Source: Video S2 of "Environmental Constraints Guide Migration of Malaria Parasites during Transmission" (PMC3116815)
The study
The authors film Plasmodium berghei sporozoites, the malaria parasite stage that a mosquito injects into skin, in mouse skin and in micro-fabricated arrays of pillars, and analyse their movement.

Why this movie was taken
It gives examples of sporozoites placed between PDMS pillars in vitro, without flow, at room temperature. Pillars are 10 µm in diameter, in a hexagonal pattern; the gap between them varies. Green is GFP in the parasite cytoplasm; red rings are pillar circumferences, added from a transmitted-light (DIC) image. According to the caption, clips show, in order: an overview of a 4 µm-gap array; one sporozoite in a 3 µm array; one in a 5 µm array; and a GFP-tlp(-) sporozoite, lacking the surface adhesion protein TLP, in a 4 µm array. The first three are taken to be wild type. Text titles are overlaid, and magnification may differ between clips. Methods give one image per second for 300 frames per recording; playback timing of each clip and a scale bar are not stated.

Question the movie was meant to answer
How do sporozoites move among pillars, and does this differ with pillar spacing or without TLP?

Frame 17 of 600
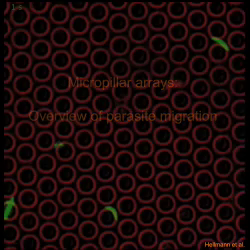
Each sporozoite is a single, slender, crescent-shaped cell, its curvature probably set by the microtubules and membrane sacs beneath its surface. From other work, it glides without cilia or shape-changing protrusions. Actin filaments and a myosin anchored in the inner membrane complex pull surface adhesins of the TRAP family rearward, so the cell slides forward over whatever those adhesins grip, typically at 1–2 µm/s. On flat glass this curved body usually traces circles, mostly counterclockwise (PMC12884444), whereas in skin it follows winding paths among cells and fibres that lead some parasites to blood vessels.

The pillars stand in for those obstacles without tissue chemistry or flow, asking how far geometry alone directs the path, and whether the adhesin TLP matters.

At 1 s in the 4 µm overview, cytoplasmic GFP marks a few separate parasites. Two are clear crescents about one pillar diameter long, each lying against a pillar; the lower one follows its circumference closely, so the body's natural bend roughly matches the 5 µm pillar radius. A small, faint signal farther left may be a cell tilted or partly out of focus, and the broad signal at the edge could be overlapping cells. One frame cannot tell gliding from resting attachment, or show which end leads.

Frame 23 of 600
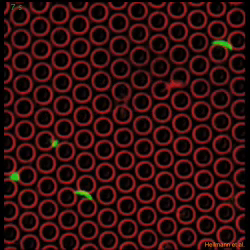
Two sporozoites are now clearly gliding, while two others remain near their starting pillars. The lower crescent leaves the pillar it hugged and threads up and left, covering about 20 µm in 6 s by the 14 µm pillar spacing, roughly 3 µm/s and faster than the usual rate. It advances quickly, nearly stalls beneath the next pillar at 4–5 s, then moves on. Its bend follows that pillar's underside before reversing to fit the top of the pillar below, so the cell probably rolls or flexes while its adhesins shift grip.

The edge signal now looks like one cell rather than an overlapping group. It travels a similar distance around one pillar and onto another, then appears as a compact spot, perhaps tilted upright along the pillar wall.

The small cell pivots within its gap, and the upper-right crescent turns slightly against the same pillar. Both may be held by adhesions that fail to turn over, but slow gliding remains possible.

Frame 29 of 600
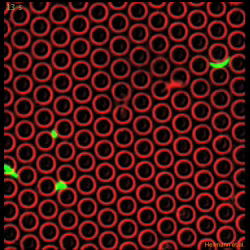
The upper-right sporozoite, which had seemed held, now glides around its own pillar, so its adhesions were only temporarily unproductive. It rocks on top of the pillar until 10 s, then travels about half a turn in 3 s, keeping its concave side on the wall from top, via the left side, to underside. That is roughly 6 µm/s, very fast for gliding. A few strong attachments probably held it until they released, and the wall's match to its curvature then kept it in orbit instead of letting it cross the gap.

The lower cell does the opposite: it advances about 11 µm to the next gap by 10 s, shortens to a spot, then becomes broad, bright and almost stationary, probably tilting up along a wall.

The edge cell swings its body about one end near the neighbouring pillar, suggesting attachment at that end, although it is partly out of view. The small cell shifts only about 5 µm, staying beside the same pillars.

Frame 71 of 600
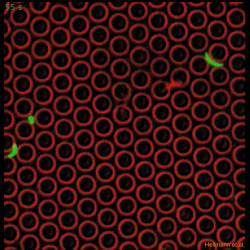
The same pillars are giving two outcomes, stable orbiting and wandering. The upper-right sporozoite stays locked to its pillar, concave side inward, and completes almost eight counterclockwise turns between 13 and 55 s, about 5.3 s per turn and never reversing. By the clock that is roughly 7 µm/s, so the earlier burst was the start of sustained gliding, not a brief release. This is several times the usual speed, so the clock may be counting frames of a thinned recording; the regularity holds either way. Because its curvature matches the wall, it can probably keep cycling adhesins without being steered away.

The lower cell creeps and reorients at just under 1 µm/s net until 32 s. It then turns down and runs, covering about 100 µm by 55 s in one wide counterclockwise loop around several pillars: along the bottom, up, back left past the small cell, and down again. It turns in the same sense as the orbiting cell but on a much larger radius, so contacts with successive walls probably unbend its path. Productive gliding probably resumed once its body regained good contact.

The edge cell slips in and out of view, then threads toward the bottom of the array in uneven steps and is gone by 42 s. The small cell was not anchored: it moves about one pillar spacing by 34 s, then stays in one gap as a compact spot, probably upright. Motion along the pillar's depth would be missed here.

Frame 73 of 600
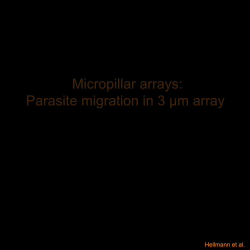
No parasite is visible here: the 4 µm overview ended at 55 s with one sporozoite still against its pillar and two others near the left edge. A title now introduces the 3 µm array, so the gap in signal says nothing about gliding or adhesion, and the next sporozoite should be treated as a separate cell.

The new clip keeps the 10 µm pillars, so the wall curvature that seemed to suit the crescent is unchanged, while the centre-to-centre spacing falls from 14 to 13 µm. A sporozoite is only about 1 µm wide, so it should still fit through. However, a cell rounding one pillar will probably touch the next more often, giving its adhesins a second surface to grip. That could pull or deflect it from orbit onto a weaving path, or the tighter space could slow it. One cell can illustrate either outcome, but cannot establish a spacing effect.

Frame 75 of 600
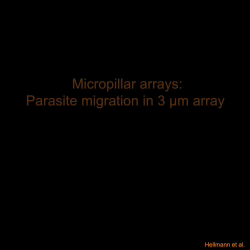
No sporozoite is in view yet: the title for the 3 µm array is still on screen, so this interval gives no evidence about gliding, adhesion or the effect of tighter spacing, and the absence of GFP signal does not reflect any loss of parasites.

The useful test once the cell appears is whether it keeps its concave side on one pillar, as the orbiting parasite did in the 4 µm array, or passes its grip to a neighbouring wall and weaves. The expectation that narrower gaps bring more contacts with a second pillar remains a guess until then.

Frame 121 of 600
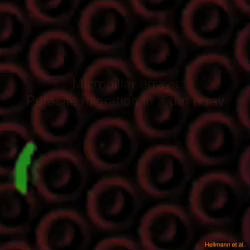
The sporozoite in the 3 µm array orbits one pillar from the moment it comes into view. It passes from the pillar's lower left, beneath it, to the right side, over the top and back to the left side, about 285° counterclockwise in four frames, always with its concave side inward. Tighter packing therefore does not prevent the kind of orbit seen in the 4 µm array.

The cell spans about 11–12 µm, using the 13 µm spacing as a ruler. It keeps a nearly constant distance from the pillar it circles, while its convex side runs close to the neighbouring walls, so a second surface is within reach yet does not pull it away. The body is a clear crescent to the right and looks flatter over the top and on the left, where the narrow passage may be straightening it or the cell may have rolled so that part of its bend points along the pillar's depth.

The path is roughly 33 µm, about 8 µm per frame. That would be too fast for normal gliding if each frame were one second, so the clip is probably accelerated. The rising GFP is the clip fading in.

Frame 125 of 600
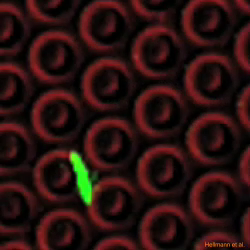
The sporozoite continues its counterclockwise lap, passing from the pillar's left side, beneath it, to its right side, about half a turn in four frames. With the preceding arc this makes more than one full turn around the same pillar, so concave-side contact is holding it in orbit.

Neighbouring walls appear to act as guides and also as a brake. The cell flattens in the gap below, between two pillars, then bends almost into an L where its front meets the next pillar, and ends nearly straight in the following gap, front end upward. The body is evidently flexible: the front probably deflects at the wall and regrips while the rear keeps pushing along the old path, although rolling could exaggerate the bend.

Its advance drops from about 8 µm per frame to 3–5 µm around this kink but never stops, so the 3 µm gap hinders it only locally. Even the mean, about 5–6 µm per frame, is suspiciously fast if each frame is one second, so the clip may be accelerated. The brighter GFP accompanies the title's fade, not a cellular change.

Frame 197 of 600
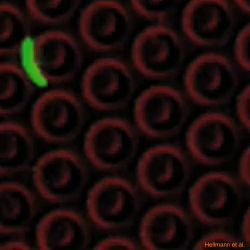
The sporozoite leaves its orbit, is held up for a long time among neighbouring pillars, then returns to orbiting. Its turning sense also reverses. Leaving the first pillar, it slides clockwise from the left side of the next one over its top (to about frame 130). Here it shortens, brightens and lingers in the gaps (131–154), hardly moving at all for seven frames (140–146) with one end against another wall, before backing away. The compact shape is probably the body tilted along a pillar's depth, stacking its GFP signal.

It then escapes upward, rounds a further pillar clockwise, becomes compact again and passes around that pillar as an enlarged blur, probably at another depth (158–171). Flat once more, it turns about 270° counterclockwise around a new pillar (172–180), folding almost into a V where its front meets a neighbour and recovering at once. It crosses to the next pillar nearly straight, and there makes about 1.3 counterclockwise turns, slowing briefly at 194–196.

Walls can thus hand the cell from pillar to pillar, detain it when it stands up, and override its usual counterclockwise bias. Net displacement is only about 27 µm for a path that many times longer: 3 µm gaps permit motility but here yield meandering and orbits. The late dimming affects pillars too.

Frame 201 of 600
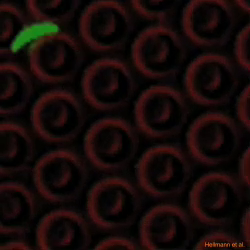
The sporozoite adds another 300° or so around the same pillar, always counterclockwise and concave side inward, bringing it to about two turns there. It passes the pillar's left side, underside, right side and top, then reaches the upper left. An orbit in the 3 µm array can therefore be stable over repeated laps, as it was in the 4 µm array. The path is roughly 30 µm in four frames with no stall, so the brief slowing just before did not end the orbit, and the implied 7–8 µm/s at one frame per second strengthens the case for sped-up playback.

The match between body bend and wall probably keeps fresh adhesion sites forming at the front as older ones release at the rear. Neighbouring pillars fill the path without derailing it: in the right-hand gap the body kinks as its convex side meets the next wall, then regains a smooth crescent, suggesting an elastic body. At the end the leading tip stands a few micrometres off the wall, possibly starting to leave.

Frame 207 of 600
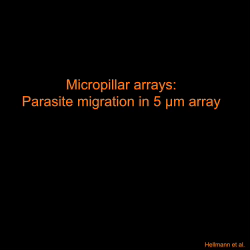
No parasite is in view. The 3 µm clip ended with its sporozoite still lying along one pillar, leading tip slightly off the wall, so whether it was about to leave that orbit stays unknown. The title now introduces the 5 µm array, and the loss of GFP signal is only the change of clip.

The pillars still offer the same 5 µm-radius wall, but centres are now 15 µm apart. A sporozoite about 1 µm wide and hugging one pillar would have roughly 4 µm free on its convex side, so neighbours should kink or deflect it less, probably favouring steady orbits. The space among three pillars would hold a circle of only about 3.7 µm radius, so a cell with a natural bend near 5 µm still could not circle there freely; it would have to wrap a pillar, weave or change its bend. This remains a guess until the next cell appears, and one example cannot establish a spacing effect.

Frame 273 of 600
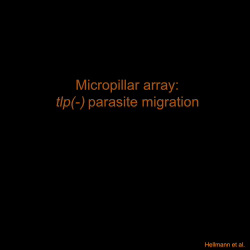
The wild-type sporozoite in the 5 µm array travels rather than orbits, weaving up one channel between two pillar columns. It enters from the bottom of the field and leaves at the top within about 16 frames, about 48 µm, without circling any pillar. It never stops: most steps are 2–5 µm per frame, with a faster run of 7–8 µm per frame near the end. This weakens my guess that wider gaps favour steady orbits.

The body remains a crescent, bent about as strongly as the pillar wall, but its concave side alternates. It first faces the left-hand pillar, then the right-hand one, then left and right again, with nearly straight moments between. The cell thus follows each wall for only a short arc before the next wall takes over, and its turning sense flips every time. It probably rolls about its long axis to present its bend to the new wall; elastic bending back and forth is possible. Alternating left and right arcs cancel, which turns a circling cell into a directed one.

The cell leaves the field before the clip fades. The next clip is *tlp*(-) in a 4 µm array, but only its title is visible. Without TLP, grip may be weaker or turn over differently, so the fair comparison is the wild-type 4 µm overview.

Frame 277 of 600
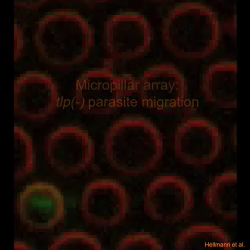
The *tlp*(-) sporozoite comes into view without a recognisable crescent and without measurable displacement, so it shows neither gliding nor a motility defect yet. Its GFP forms a diffuse patch within one pillar's outline, with signal around that rim and a faint glow in the gap to the right. The parasite could be lying out of focus on the pillar's top, or it could be upright against the wall with its fluorescence spread through the transparent PDMS. It cannot be inside the solid pillar. The brightening is the clip fading in, not a rise in GFP.

From other work, TLP belongs to the TRAP family and helps sporozoites adhere and move through skin, but they can still glide without it because related adhesins remain. If the mutant grips walls less firmly, it might leave a pillar sooner than the wild-type cell that orbited in the 4 µm overview. That is a guess, to be tested once its body outline and path become visible.

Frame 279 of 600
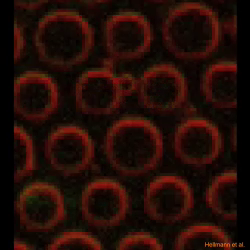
The *tlp*(-) sporozoite has probably changed its depth or its contact with the pillar, although its body still cannot be resolved. The GFP patch inside the pillar's outline holds its position at first, then abruptly drops to a faint remnant toward the upper left, with weak haze in the gaps above and to the right. The pillar rims brighten over the same interval, so a clip fade cannot explain the loss, and bleaching would rarely be so sudden.

The earlier glow was probably light from a parasite on or against the pillar, spread through the transparent PDMS. Its collapse would fit the cell gliding farther out of focus, tilting or leaving the wall, so absence of lateral displacement does not mean it was stationary. Passive detachment is equally possible.

The cell could be moving without TLP, but the frames give no path, speed or residence time to compare with the wild-type orbiting cell.

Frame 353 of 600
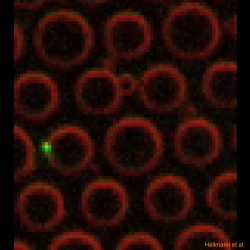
The *tlp*(-) sporozoite is motile: it slides clockwise around one pillar for much of this interval, then appears in a neighbouring gap, moving in depth as well as sideways. Its out-of-focus GFP lies along the pillar's upper-left rim, then as an arc over the top, then at the upper right and on the right side, where it blurs across the pillar's outline. This orderly advance along the wall makes the passive detachment I left open unlikely, and shows that partial wall-following does not need TLP.

The signal then leaves the right side abruptly, shows faintly above the pillar and stretches up the gap about 14 µm away, a sharp upper end leading into a blurred tail. The cell may have swung back over the top at another depth; because that step is not seen, a second parasite remains possible. It then becomes a compact, bright spot, shifting to the opposite wall and probably upright, so the brightening reflects focus and stacked cytoplasm. The sharper end probably reached the focal plane first, as the parasite climbed or descended.

Remaining TRAP-family adhesins probably supply this traction. TLP is therefore not essential for gliding along a pillar, but this cell cannot show whether its loss shortens pillar contact.

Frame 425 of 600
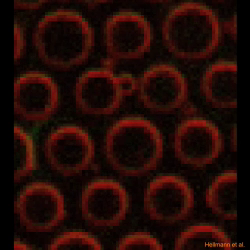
The *tlp*(-) sporozoite glides almost a full turn around one pillar, then peels off it. Its compact spot lengthens along the left wall, supporting the earlier upright reading, and the body passes counterclockwise beneath the pillar, up its right side and over the top, concave side inward. TLP is therefore not needed to hold this orbit; other TRAP-family adhesins probably supply the grip, while body curvature matches the wall.

At the top, the cell stands off the wall as an arc bridging toward the upper-left pillar. It advances least here, perhaps while its front regrips, then turns down along the neighbouring pillar to the left, apparently pressing its convex side there. It keeps turning the same way but on a wider arc, re-entering its starting gap on the opposite wall.

The path is roughly 35–40 µm, about 0.5 µm/s if each movie frame is one second. That would be slower than the wild-type orbit, but uncertain playback prevents blaming TLP loss, as do possible room-temperature and cell-to-cell variation. Weaker grip could explain the departure, yet wild-type cells also leave pillars.

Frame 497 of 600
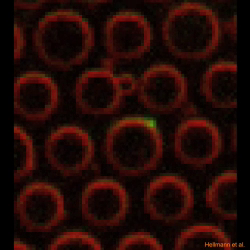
The *tlp*(-) sporozoite keeps gliding and reverses its turning sense as it passes from one pillar to another. It first extends the wide counterclockwise arc, moving down its starting gap, across the top of the pillar below, then up the right wall of the pillar it had orbited. Instead of wrapping that pillar again, its leading end bends away to the right-hand neighbour, and the body follows clockwise over its top, concave side inward.

Advance is least at this handover, perhaps while the front forms new attachments and the rear releases. The cell probably rolls about its long axis to point its bend at the new wall; flexing alone is possible. The wild-type cells in the 3 and 5 µm arrays also changed turning sense between walls, so this is not a peculiarity of the mutant: walls can apparently override the usual counterclockwise bias with or without TLP.

The roughly 34 µm path is about as fast as the previous stretch, so TLP loss does not stop sustained gliding or wall switching. The bright leading end has probably come into focus or tilted along the pillar.

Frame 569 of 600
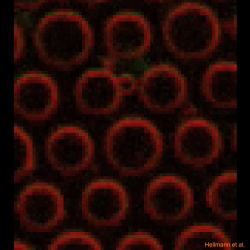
The *tlp*(-) sporozoite breaks off its clockwise turn instead of completing an orbit, and probably moves on through the depth of the array. Its bright end barely moves from the pillar's upper right while a blurred end now points up to the next pillar; the whole streak then shifts a few micrometres that way and stands in the gap. The body has probably pivoted on one remaining attachment, with the blurred end gripping the new wall, although the front could have bent back there instead.

The cell then drops out of focus for about 30 frames (524–552). If it is the same individual, it resurfaces on the far side of that next pillar, first as a faint glow on top, then for about nine frames (555–563) as a compact, intensely bright spot that hardly moves, probably the body standing upright at the wall with its GFP stacked. It then spreads abruptly into a dim, broad patch toward the pillar's upper left, so it has tilted or left the focal plane. A counterclockwise route around the hidden side would be about 20 µm and fit its earlier pace, but this is a guess.

A faint streak at the left edge is present while the cell is hidden and beside the bright spot, so a second, defocused parasite is likely. Adhesion without TLP is clearly reversible, but whether these departures reflect weaker grip remains unresolved.

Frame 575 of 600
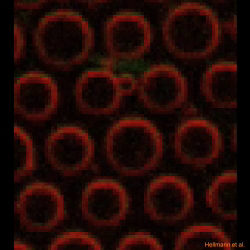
The *tlp*(-) sporozoite is probably moving on from the pillar it reached, into the passage beneath the next row, rather than continuing around it. Its defocused GFP starts as a compact patch at that pillar's upper left, then brightens and spreads left under the pillar above, while its right edge stays nearly in place. A fainter patch later appears beyond, giving a total span of about 12 µm, close to one body length. The cell may therefore be tilting flatter as its front advances and its rear remains near the old wall; rising toward focus could also reveal more of it without much gliding. The far patch could instead be another parasite.

The faint signal at the left edge fades, so that cell probably left the focal depth.

If this is one cell, its leftward heading follows from a counterclockwise path over the old pillar, supporting the earlier guess. This again shows release without TLP, but not weaker grip, because the moment of contact loss is blurred.

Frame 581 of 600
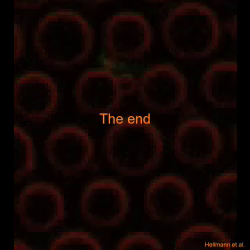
The *tlp*(-) sporozoite probably has one end at the focal plane, in the gap between two pillars of the row above, while the rest of its body trails out of focus. The faint far patch sharpens by frame 577 and joins the diffuse GFP as one bent streak of about 11 µm, roughly a body length, so my alternative that it was a second parasite is now less likely. Its sharper end angles upward between the pillars, consistent with the front tilting in depth and contacting a new wall, though which end leads is not certain.

After that the cell barely moves. It may be paused while its adhesins regrip, as at earlier handovers, but a few frames cannot show arrest; the final GFP loss is the clip's fade.

Across its clip, this mutant orbits, switches pillars and changes turning sense, so the remaining adhesins can support gliding without TLP. Whether TLP loss shortens pillar contact or slows gliding needs many cells with known timing.

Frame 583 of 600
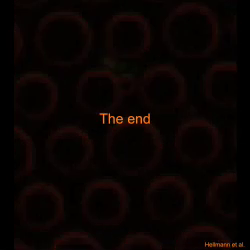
The *tlp*(-) sporozoite shows no measurable movement before the clip fades out: its faint GFP keeps the same bent outline in the gap below the upper pillars, and it dims together with the pillar rims, so the loss of signal reflects neither bleaching nor departure from the focal plane. The fade may be running over a held last image, which weakens my suggestion that the cell had paused to regrip. Whether its front was attaching to the next wall stays unknown.

The movie therefore ends with wild-type and *tlp*(-) cells both shown to round pillars and transfer between them. Pillar walls that match the body's bend probably favour orbiting, while contact with neighbours, rolling and tilting probably redirect the cell. With one cell in each of the last three clips and uncertain playback timing, effects of gap width or TLP on speed and pillar contact cannot be separated from differences between individuals.

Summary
Sporozoites glide by pulling surface adhesins rearward with an actin–myosin motor (known from other work), and here pillar walls steer that motion. In the wild-type 4 µm overview (clock 1–55 s), one cell rocks on its pillar until 10 s, then orbits counterclockwise, concave side inward, for about eight and a half unbroken turns. Another creeps until 32 s, then runs about 100 µm in a wide loop past several pillars. In the 3 µm array (frames 117–201), a single cell makes more than one turn around a pillar, leaves, stalls among neighbours (131–154), rounds others in both senses, and ends with about two turns around another pillar. In the 5 µm array (225–241), a cell weaves about 48 µm up one channel, its concave side alternating between left and right pillars. The *tlp*(-) cell (274–583) slides clockwise along one pillar while out of focus. It, or possibly a second cell, then makes almost a full counterclockwise turn around another by about 400, and passes to a third in the opposite sense by 497. It then probably moves on through the array's depth, standing up briefly (555–563), until the clip fades. Body curvature matching the wall probably favours orbiting; contacts with neighbours, rolling and tilting probably redirect or detain cells.

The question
The movie answers partly. It shows clearly that sporozoites can orbit one pillar repeatedly or move among pillars, and that one cell can do both (overview frames 26–71; 3 µm array, 117–201). It also shows that a cell without TLP can still orbit and switch pillars (353–497), so TLP is not essential for either. The examples differ between arrays: the 3 µm cell orbits, stalls and meanders, whereas the 5 µm cell travels along a channel without orbiting. With one cell each, this suggests but cannot establish an effect of spacing. Nor does it show whether TLP loss changes speed or pillar contact time. The mutant is a single, often defocused cell. Its clip runs for about 300 frames, the length of a full recording, while the wild-type clips are far shorter and imply up to 7–8 µm per frame, well above the usual 1–2 µm/s (PMC12884444). They may have been thinned, although the overview clock reads one second per frame. From other work, losing TLP causes only a small defect in skin migration (PMC8557484). These comparisons need many cells per condition with known timing.

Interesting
1. Turning sense follows the wall. Wild-type cells reverse it in the 3 µm array (126–158 against 172–201) and repeatedly in the 5 µm array (225–241), as does the *tlp*(-) cell (425–497). On flat supports sporozoites turn mainly counterclockwise (PMC12884444), so walls can override this bias. The reversals are fairly certain; that the cell rolls to point its bend at the new wall is a guess. Fast 3D imaging with an asymmetric surface marker, in wild type and mutant, would test it.

2. The body bends and recovers. In the 3 µm array it kinks almost into an L or V where its front meets a neighbouring wall, then straightens or regains its crescent (123–126, 175–178). This suggests an elastic cortex; confidence is moderate, since tilt exaggerates bends. Tests could combine 3D shape tracking with mutants in subpellicular microtubules or inner-membrane-complex proteins.

3. Cells switch between being held and sustained runs. One overview cell rocks until 10 s, then orbits without a break to the end. The 3 µm cell stalls, compact and bright, for some 24 frames, and later orbits freely. Being upright or poorly matched to a wall may prevent productive grip until the concave side finds a pillar. The order of events is seen, the mechanism a guess. Traction or interference-reflection imaging, with low-dose actin drugs, could link adhesion release to the start of each run.

